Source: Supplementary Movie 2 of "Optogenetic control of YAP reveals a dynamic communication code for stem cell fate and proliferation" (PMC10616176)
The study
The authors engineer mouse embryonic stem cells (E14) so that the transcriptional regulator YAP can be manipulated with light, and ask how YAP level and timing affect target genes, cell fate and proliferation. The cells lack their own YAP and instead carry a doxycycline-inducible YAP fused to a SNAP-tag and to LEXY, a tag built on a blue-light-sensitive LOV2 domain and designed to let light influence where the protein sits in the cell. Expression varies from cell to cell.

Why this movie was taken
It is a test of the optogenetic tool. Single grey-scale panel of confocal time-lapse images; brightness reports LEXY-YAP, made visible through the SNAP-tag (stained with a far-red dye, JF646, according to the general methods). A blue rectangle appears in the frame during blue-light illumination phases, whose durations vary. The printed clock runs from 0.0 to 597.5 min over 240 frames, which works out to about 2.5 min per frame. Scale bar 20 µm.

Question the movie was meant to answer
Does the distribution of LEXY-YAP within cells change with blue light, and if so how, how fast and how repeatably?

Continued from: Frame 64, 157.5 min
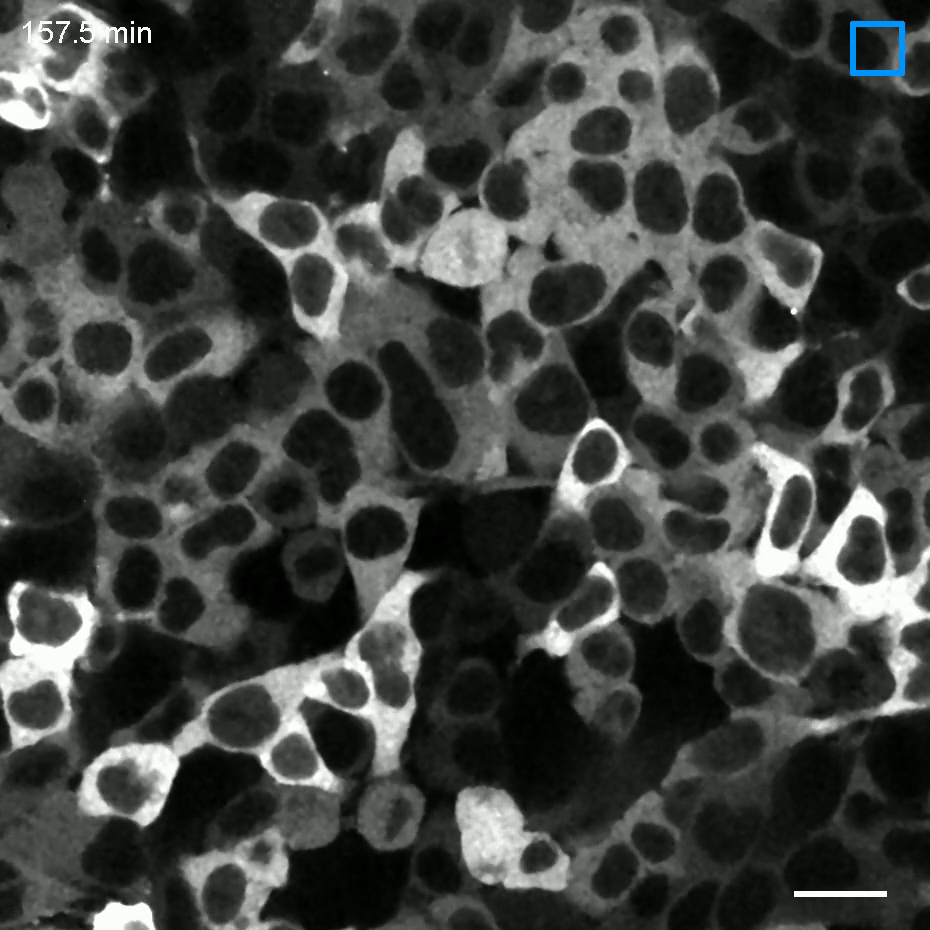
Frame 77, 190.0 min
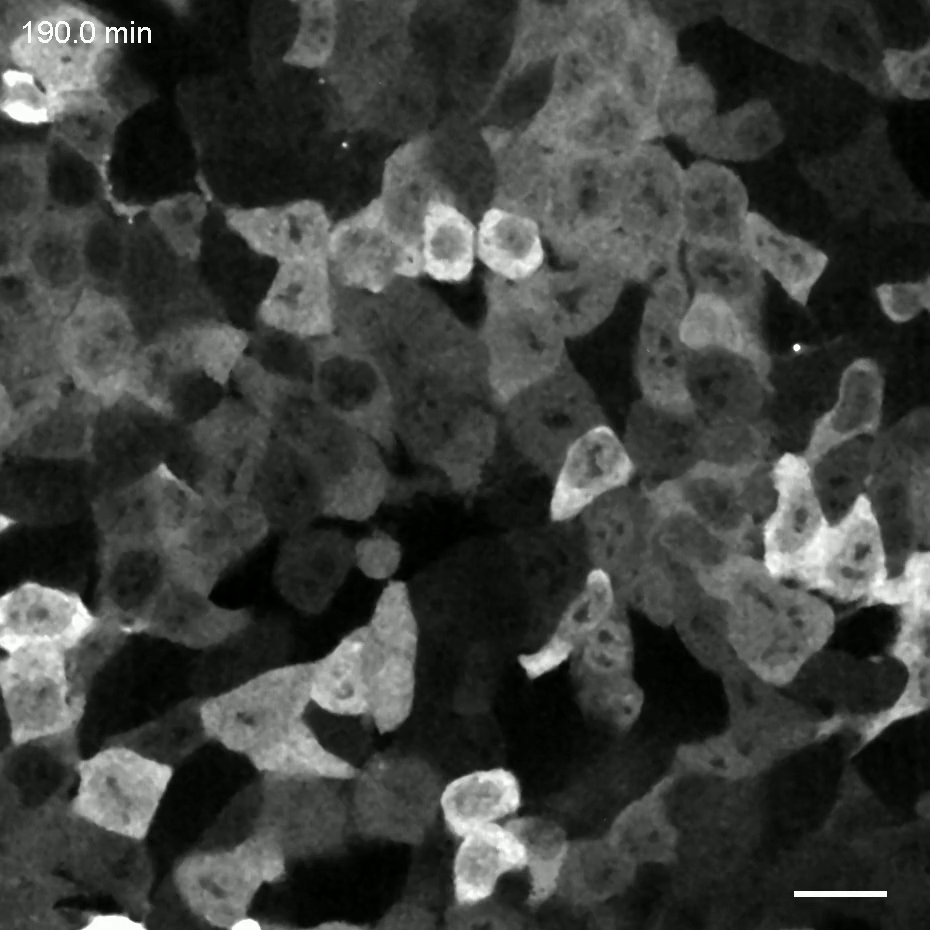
After roughly 55 minutes of blue light, the longest hold so far, import refills the nuclei about as readily as after shorter exposures, so sustained export has left LEXY-YAP and its transport route reversible. Interphase nuclei stay depleted through 180 min, are partly filled and mottled in the dark at 185 min, and by 190 min have climbed to about 70% of their cytoplasm, with probable nucleoli again standing out as dark spots.

Both very bright mitotic cells divide. The lower one has separated by 162.5 min, and its daughters show clear nuclear depletion by about 167.5–175 min; the cap-shaped cell's daughters follow by 180–185 min. At 190 min both pairs still hold a cytoplasmic excess, but so does much of the colony in mid-refill, and the lower pair is no slower than the rest.

The triangular cell with the notched nucleus loses its dark nucleus between 162.5 and 167.5 min despite light, then rounds up, probably in mitosis. The tall bright cell becomes uniform by 185 min, ahead of its neighbours and without nucleoli, suggesting envelope breakdown rather than ordinary refilling.

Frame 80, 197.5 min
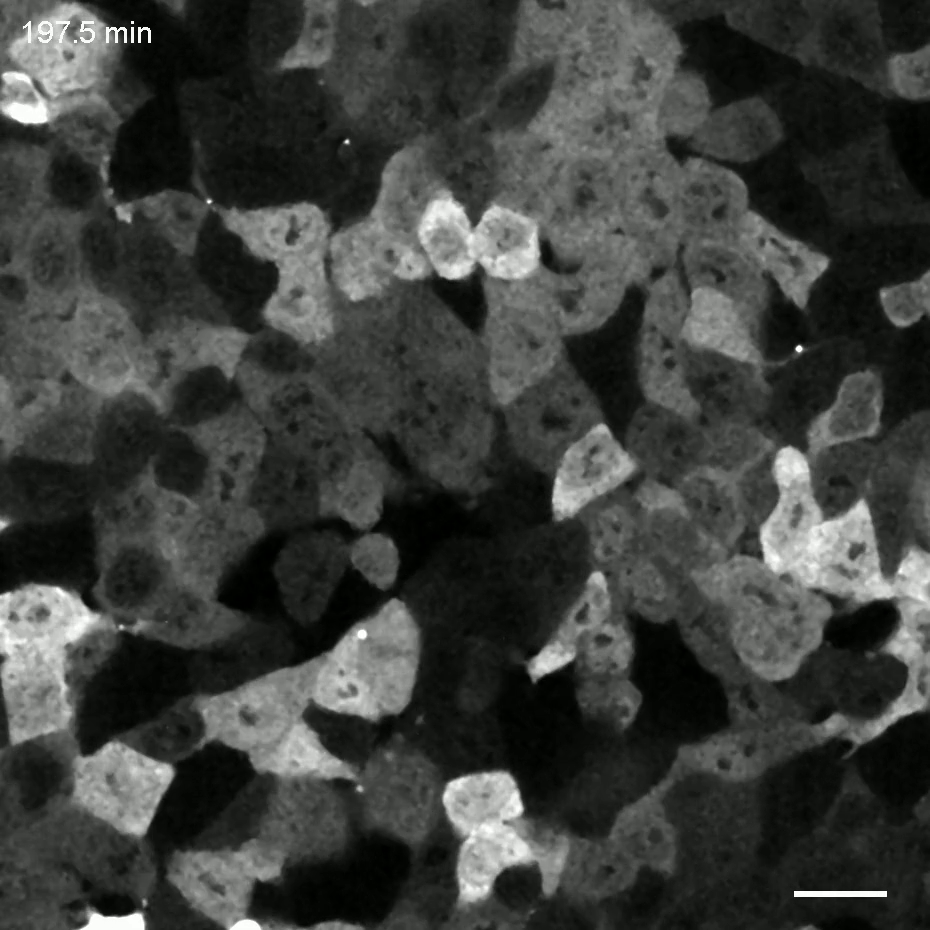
LEXY-YAP finishes most of its return to the dark state, and then shows the first sign of leaving again. Interphase nuclei rise from about 70% of their cytoplasm at 190 min to nearly 90% at 195 min, their nucleoplasm smooth around dark, probably nucleolar, spots. At 197.5 min, before any marker, almost all of them dim by a few per cent as cytoplasm brightens, the same small dip that has preceded each earlier marked phase.

The recently divided bright pairs mostly keep pace. The lower pair reaches about the colony's level or slightly above by 195 min. The upper pair fills more gradually and stays somewhat dimmer than its cytoplasm, one sister levelling off near three quarters. Young nuclei therefore do not generally refill slowly; the upper pair, only about 15 min past division when the light went off, may still be building import capacity or may keep a residual bias toward export.

The tall bright cell stays uniform and broadens without visible nucleoli, consistent with mitosis, but has not visibly divided. The dark nucleus in the centre-left shrinks and disappears, more likely by leaving the focal plane than by refilling.

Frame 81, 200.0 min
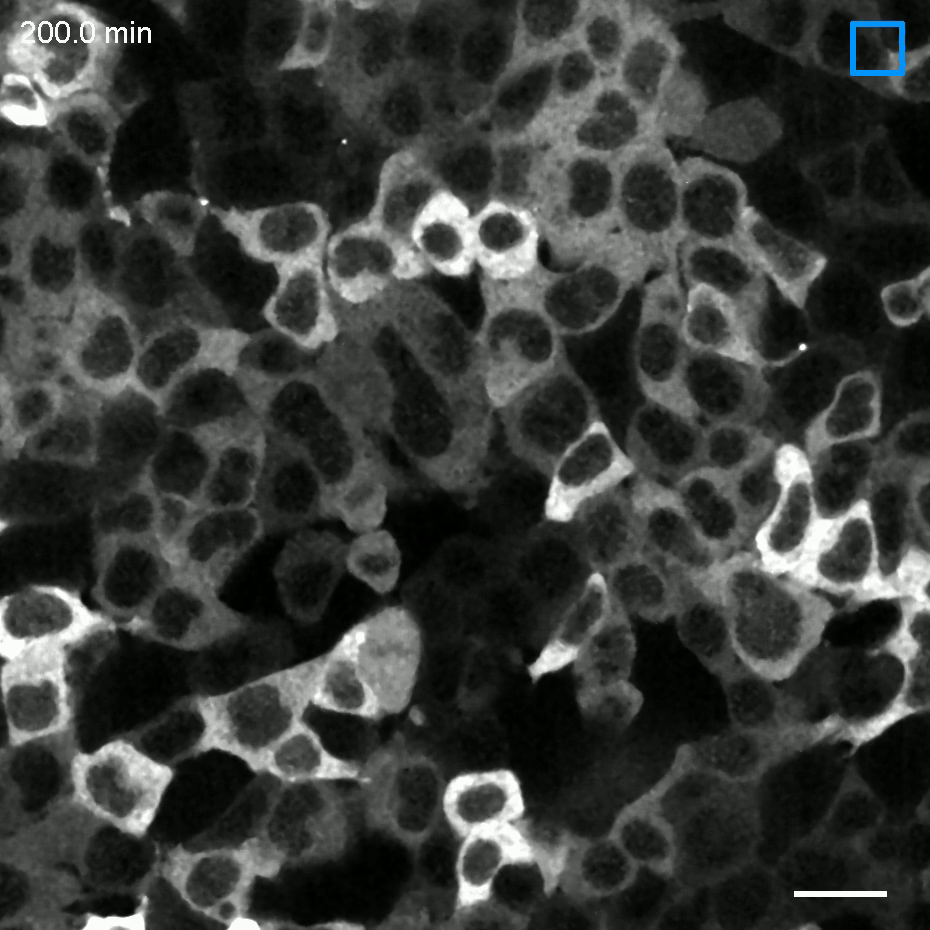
Blue light again tips LEXY-YAP to net export, and interphase nuclei lose most of their pool within one 2.5-min interval. Nuclei near the level of their cytoplasm, with only probable nucleoli showing, are now dark and sharply bounded, while the surrounding cytoplasm brightens. The response is about as fast as at 125 min, so the long hold and recovery have not noticeably weakened it; faint mottling suggests the slower tail of export is still to come.

Both recently divided bright pairs empty strongly, including the upper pair that refilled more slowly. Their export is therefore working well about half an hour after division; whether the upper pair's lag came from immature import or residual export remains open.

A large bright cell in the lower centre-left, probably the tall one noted earlier, stays uniform beside a neighbour with a clear nucleus, supporting mitosis without an intact envelope. Two dimmer cells at the upper right also stay uniform, but may be mitotic or sectioned away from their nuclei. A bright lower-left cell shows only irregular central dimming, perhaps slower export or early mitosis.

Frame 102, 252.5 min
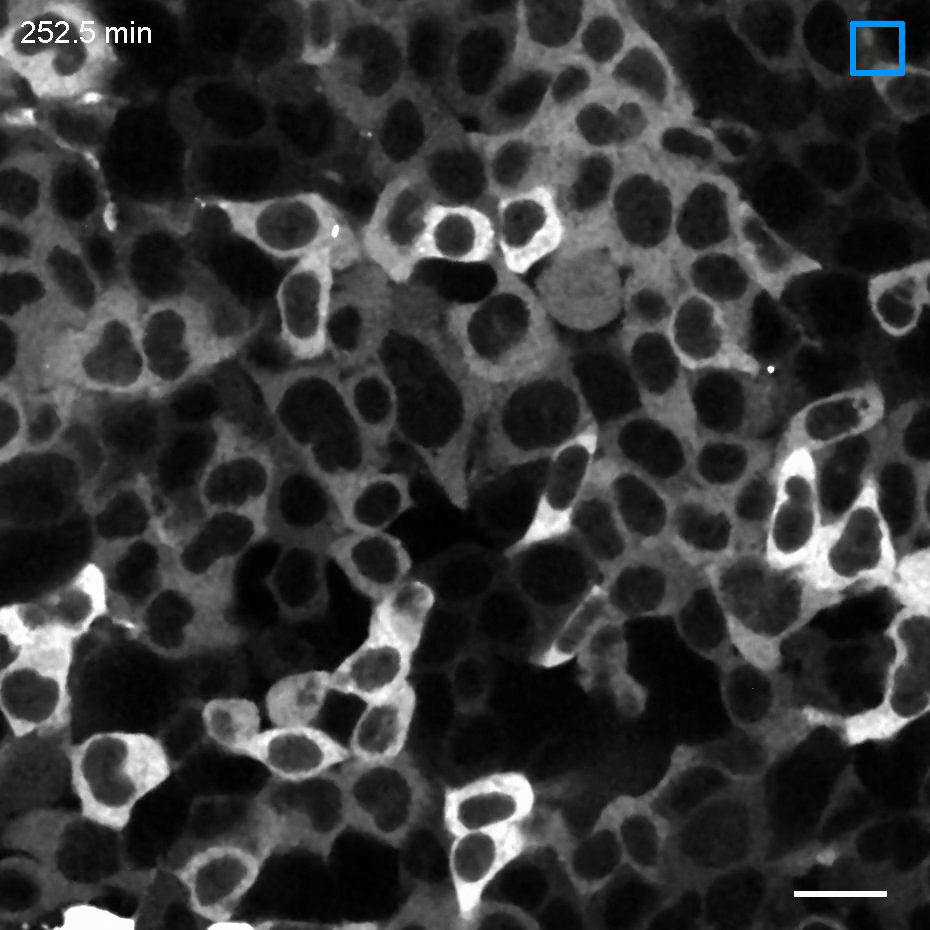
Under continuous blue light, export holds LEXY-YAP out of interphase nuclei for another 50 minutes or so. The mottled remainder is gone by 210 min and nuclei stay dark and sharply bounded to 252.5 min, so this hold is as stable as the earlier long one.

One bright cell in the lower-left colony now shows a nearly complete mitosis. Its nucleus is still depleted at 210 min, is grainy and blurred at 217.5, and has vanished by 225, as LEXY-YAP mixes through the cell after probable envelope breakdown. The cell is round at 235 min and two daughters by 245, and at 252.5 their nuclei begin to exclude the protein again. The uniform bright cell beside it had already divided by 210 min, and its daughters regain dark nuclei by about 217.5–225. A cell below the upper bright pair becomes uniform by 235 min and rounds up, probably also in mitosis.

The bright lower-left cell with irregular dimming at 200 min develops a clear, indented nucleus and does not divide, favouring slower export over early mitosis.

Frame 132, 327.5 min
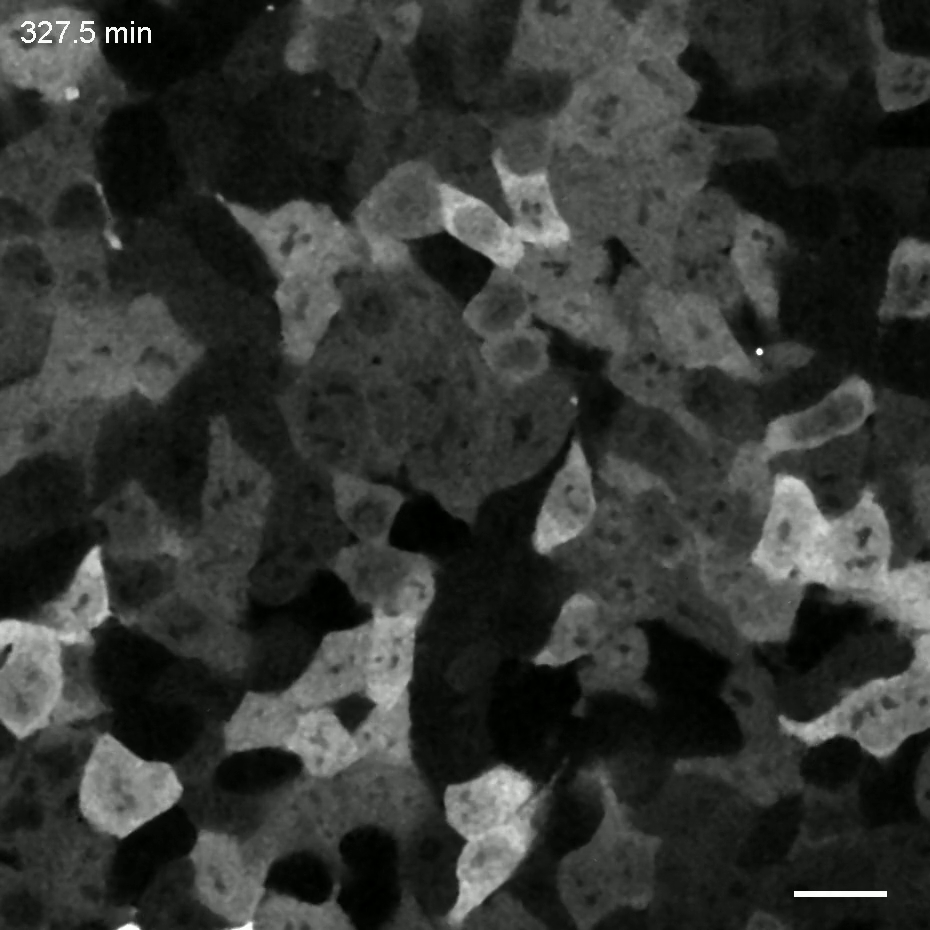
Import again refills nuclei promptly after by far the longest hold: export kept LEXY-YAP out of interphase nuclei without visible drift from 200 min to at least 315 min. By 327.5 min, in the dark, most nuclei have regained about three quarters or more of their cytoplasmic level and are still filling, with nucleoli reappearing as dark spots. Nearly two hours of light has therefore not noticeably impaired the import route or the tagged protein.

Mitoses continue under light. The round cell below the upper bright pair has apparently divided by 265 min, and both probable daughters have dark nuclei by 277.5. The large cell beside it has a ragged nucleus at 265 min, is uniform by 277.5, and gives way to two small cells re-forming depleted nuclei by 302.5. At 327.5 min one of these young nuclei is still clearly dimmer than its cytoplasm, but the other has refilled as far as most of the colony, so slow import after division is possible rather than general. In the upper bright pair, one sister nearly equalises while the other keeps a moderate cytoplasmic excess. Recent division no longer explains that well, so its import-export balance or its speed of refilling probably differs.

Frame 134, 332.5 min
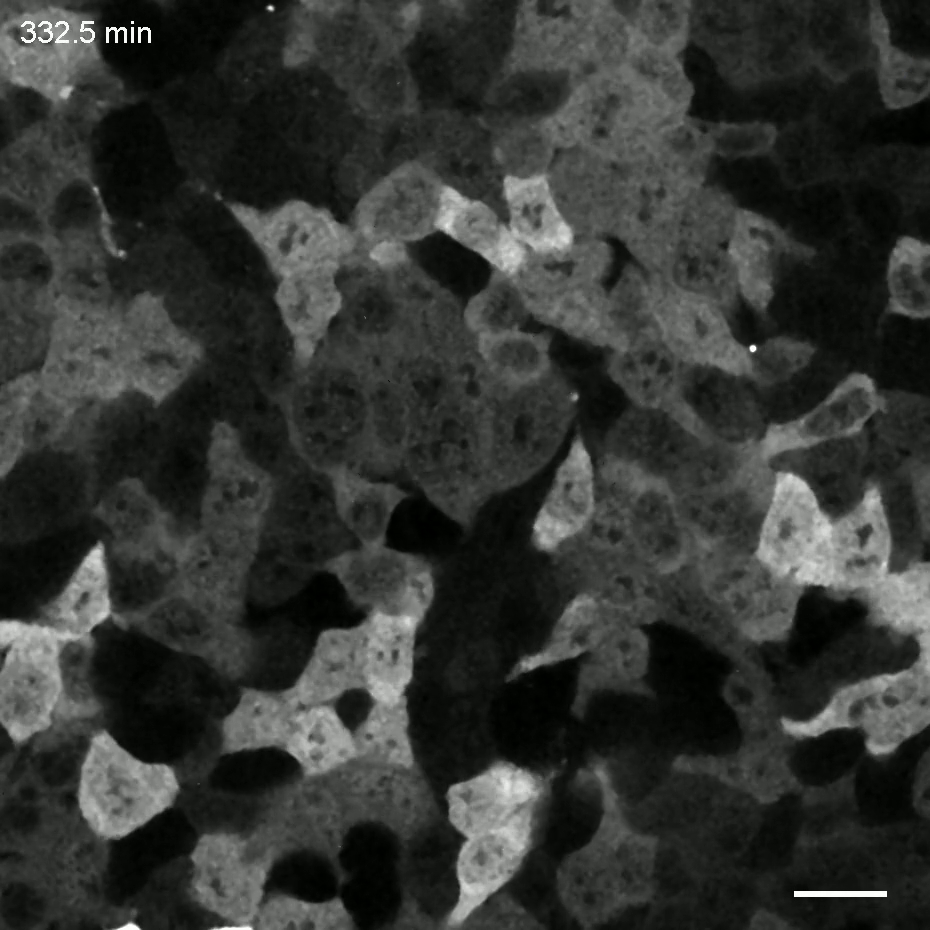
LEXY-YAP gains a little more ground in the nuclei and then starts to lose it. With no marker shown, nuclei rise from about 73% of their cytoplasm at 327.5 min to 80% at 330 min, around dark, probably nucleolar, spots, so refilling was not yet finished. At 332.5 min nearly all of them dim and become sharply outlined, most visibly in the large central cell group, while their cytoplasm brightens slightly. The same reciprocal dip has come one frame before the marker in the earlier cycles, so this is best read as the first moments of renewed export under light that has only just come on, rather than a change of focus.

The two small, recently divided cells below the upper bright pair have nuclei dimmer than their cytoplasm; one of them had refilled about as far as the colony at 327.5 min, the other less. The rod-shaped cell also shows a cytoplasmic excess. In the lagging bright sister, the nucleus comes closer to its cytoplasm between 327.5 and 330 min, which points to late refilling and weakens the idea of a settled difference from its sister.

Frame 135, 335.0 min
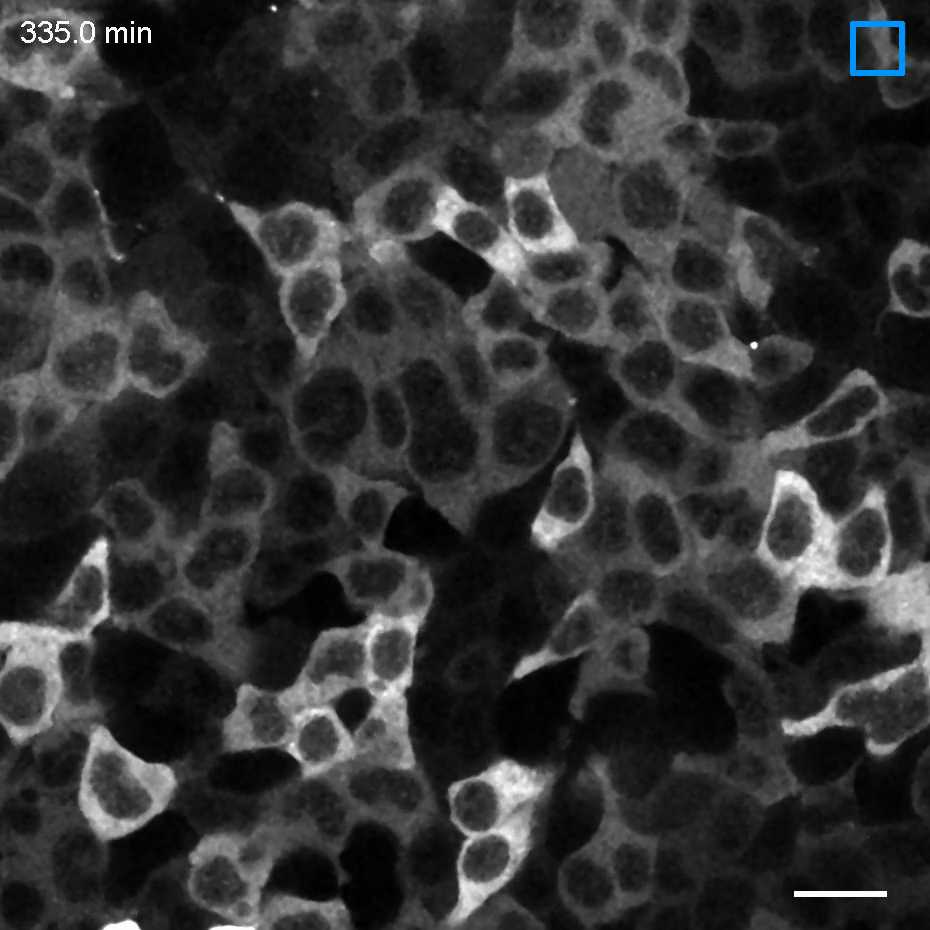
Blue light again shifts LEXY-YAP to net export, and interphase nuclei lose most of their pool within one 2.5-min interval, about as fast as at 125 and 200 min. The preceding hold of nearly two hours has therefore not noticeably weakened the switch. The bright neighbouring pair in the close-up shows it best: their nuclei, almost level with the cytoplasm at 332.5 min, are now dark and sharply bounded inside a brighter cytoplasm, and the probable nucleoli have lost contrast. Those filled nuclei show that the bulk of export came after 332.5 min; the slight colony-wide dimming in that frame was probably its very beginning.

The rod-shaped cell and the recently divided small cells deplete further from their partly filled state, so their export works well. Faint mottling, strongest in bright cells, suggests export is unfinished.

Two smooth, dimmer cells beside the bright rectangular cell in the upper centre stay uniform and lack nucleoli, probably because they are in mitosis.

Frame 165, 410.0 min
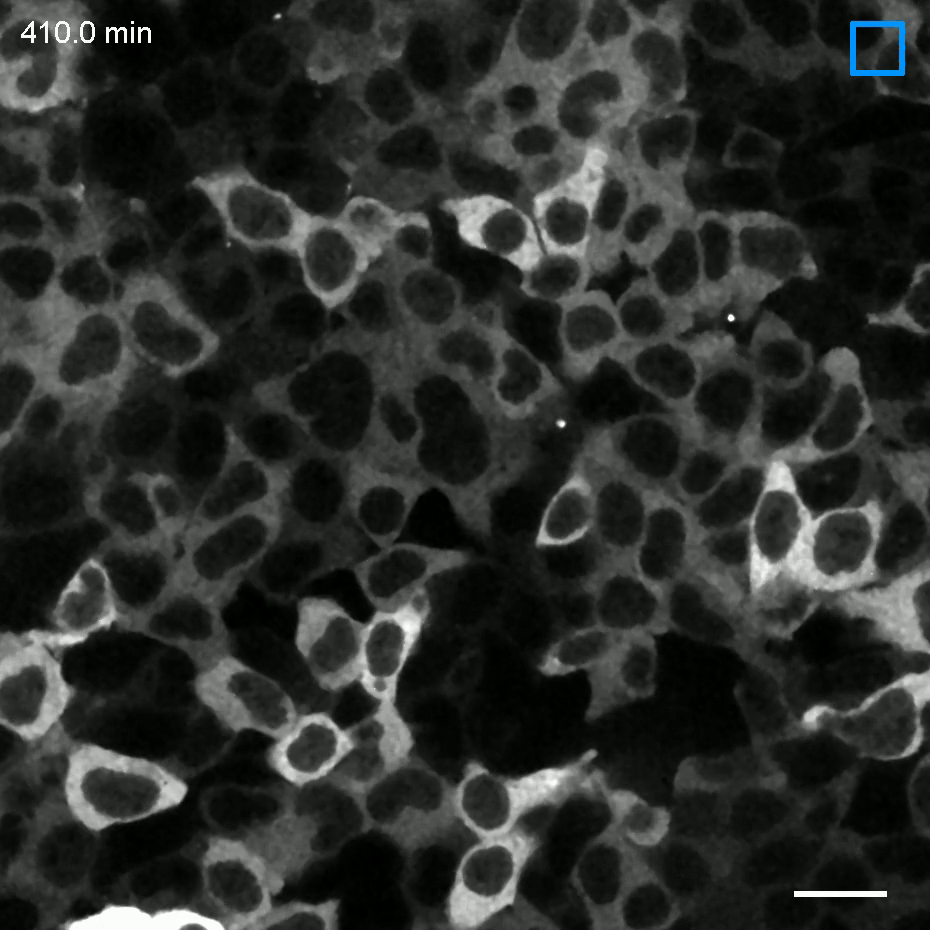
Export under continuous blue light holds LEXY-YAP in its low-nuclear steady state for the full 75 min. Most of the mottled remainder seen at 335 min has cleared by 347.5, and interphase nuclei then stay dark and sharply bounded to 410 min. Cells keep moving and nuclei change shape, but without any visible drift back toward import, so this hold looks as stable as the earlier ones.

Mitosis again provides the main exception. The large cell at the right edge of the central group keeps a depleted nucleus through 372.5 min, then is round and uniform at 385 and 397.5, probably after envelope breakdown. It has left the plane by 410 min, so its division is not seen. Beside the bright rectangular cell, the larger smooth cell seems to give way to small cells that re-form depleted nuclei by about 360 min, supporting the mitotic reading. Its neighbour with a large dark nucleus becomes uniform by 372.5 min, probably entering mitosis too; small depleted nuclei lie there at 410 min, possibly including its daughters.

